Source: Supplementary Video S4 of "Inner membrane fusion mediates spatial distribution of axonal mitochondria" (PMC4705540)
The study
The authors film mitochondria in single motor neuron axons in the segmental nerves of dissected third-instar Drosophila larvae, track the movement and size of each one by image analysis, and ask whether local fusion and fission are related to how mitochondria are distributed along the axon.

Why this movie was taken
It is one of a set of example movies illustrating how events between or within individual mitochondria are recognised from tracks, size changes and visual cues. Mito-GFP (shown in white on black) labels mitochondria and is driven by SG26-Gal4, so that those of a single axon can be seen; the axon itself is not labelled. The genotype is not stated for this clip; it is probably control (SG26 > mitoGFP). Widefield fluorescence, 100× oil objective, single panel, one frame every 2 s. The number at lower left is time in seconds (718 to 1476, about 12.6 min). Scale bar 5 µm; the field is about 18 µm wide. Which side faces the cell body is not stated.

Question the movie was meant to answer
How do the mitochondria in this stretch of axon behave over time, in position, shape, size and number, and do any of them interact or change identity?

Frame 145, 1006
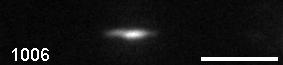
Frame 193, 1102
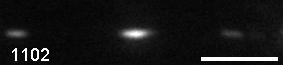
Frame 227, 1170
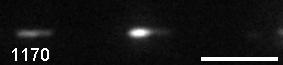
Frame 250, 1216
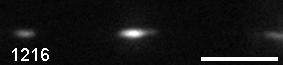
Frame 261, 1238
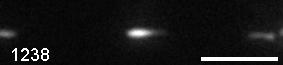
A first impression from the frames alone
A tail drawn out over about 8 min breaks within one frame interval; the body and the freed segment spring apart. Frames: the resident gains a thin dim tail on the entry side from about 994 s. By 1400 s it reaches about 2.4 µm while the body compacts. At 1474 s the tail is replaced by a detached dim segment across a gap of about 2 µm. The body has shifted about 0.3 µm the other way and lengthened slightly. Knowledge: in cultured cells tension can pull out mitochondrial tails that Drp1 helps sever. Inference: a continuous tubule under tension gave way, producing a very unequal fission that leaves a bright parked body and a small mobile daughter. The source apparently lists the clip as fission of a stationary mitochondrion. The long tail stage and the recoil are the less expected parts.

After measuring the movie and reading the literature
A mitochondrion's thin tail breaks and the body shifts
In one fly larval nerve fibre, a parked mitochondrion slowly grew a thin tail over about eight minutes; the tail then parted within two seconds, its outer part moved away, and the body slid about 0.4 micrometres the other way, which would fit release of a pull but was seen only once.

What is missing comes first. This is one tail break, on one mitochondrion, in one movie, with two frames after it. A single matrix label in widefield cannot show that the tail's interior was continuous with the body, or that motors, Drp1 or tension were at work. A test I could run went partly against the first reader: bodies do not generally recoil when partners part. In this movie 8 of 12 detected separations moved the body away, but only 1 of 12 beyond 2 SD, and two events carry the mean (p 0.023; the 1474 s break fell outside the test window). In S1, S2 and S3 it was 6 of 11, 14 of 24 and 5 of 8, with no mean effect; S6 could not be tracked and S2 tracking jumped.

The observation itself is real. A parked mitochondrion shortens from 1.81 to 1.04 µm while a thin dim tail lengthens on its right from about 1.1 µm near 1000 s to 2.7 µm at 1472 s. Growth is not steady: the tail shortened at 1200-1240 s, and movers hide it twice. Between 1472 and 1474 s the inner tail vanishes and a 1.5 µm piece lies beyond a 2 µm gap. The body shifts 0.40 µm the other way in two frames, the largest such movement in the movie, although 1046 and 1094 s come close. Neighbours moved oppositely, so drift does not explain it.

A break in a continuous tubule is the best explanation of this event (about 70%). The freed piece is shorter than the visible tail at equal brightness, with less total signal, as if a stub had retracted. A docked separate mitochondrion remains possible (about 25%). The body shift starts in the frame of the break, and two partners at 1046 and 1442 s had also displaced the body before it returned; I put passive release at about 55%. The piece did not brighten as it shortened and left at steady transport-like speed, so only the body could be said to recoil.

Fig. S3B shows this event, with the tail marked as a daughter from 1318 s and tracked until 1558 s; the legend says fission with substantial shape changes. No mechanical reading was found in the text, and Figs 1 and 7 add none.

The nearest known result, tail-autotomy fission in cultured cells, already describes rounding body, thin tail and break, and shows that pulling causes it. What is left is an instance in an axon, its long tail stage, and one body shift whose cause is untested.

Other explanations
(a) A separate dim mitochondrion docked against or behind the body, then carried off: about 25%. For: dim movers often dock here and widefield cannot show a shared matrix; a mechanical link without fusion would also shift the body. Against: persists and lengthens about 8 min, freed piece shorter than visible tail at equal brightness.
(b) Drift, registration or nerve contraction: under 3%. Neighbours moved the other way.
(c) Focus change hiding the inner tail: under 2%. The segment translates and the source kymograph follows it away.
(d) For the body shift alone: ordinary active movement or reversion coinciding with the break, about 40%. For: comparable two-frame movements at other times (5.6 px at 1094 s) and no general recoil in a check. Against: onset in the very frame of the break, after about 8 frames with the centre steady within about 1 px.

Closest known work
PMC10998583 (PNAS 2024; opened), nearest: 'tail-autotomy fission'. A thin tubule is drawn from a mitochondrion that rounds up, then breaks at the junction or within the tubule; 6-14% of natural fissions in cultured lines; kinesin pulling induces it, sustained pulling more so. Same: rounding bright body, thin tail, very unequal break, tension idea. Left as new: one instance in an axon of a dissected larva, a tail stage of about 8 min, and a body shift at the break, which the passages I read do not report.
PMC4705540 (source; opened): same event, called fission.
PMC7478960 (abstract only): KIF5B-driven mitochondrial tubulation; about nucleoid transport, not axonal breakage.
PMC13131845 (search opening only): model of mitochondrial mechanics and jams in axons.

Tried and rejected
Recoil as a general result of separation: not supported; main movie 8 of 12 away but 1 of 12 beyond 2 SD, S1 6/11, S2 14/24, S3 5/8 with no mean effect. Common motion at the break: rejected. Common jitter with the left mitochondrion, 1110-1164 s: step correlation -0.16. Monotonic growth: rejected. Elastic contraction of the freed segment: not supported. Neck thinning: undecided. Length versus mean-brightness correlation (r -0.84): not used, since dividing by length builds it in. Out-of-focus object near x 255: too noisy as a fiducial (SD about 2 px). S6 tracking in a check failed and is not counted.

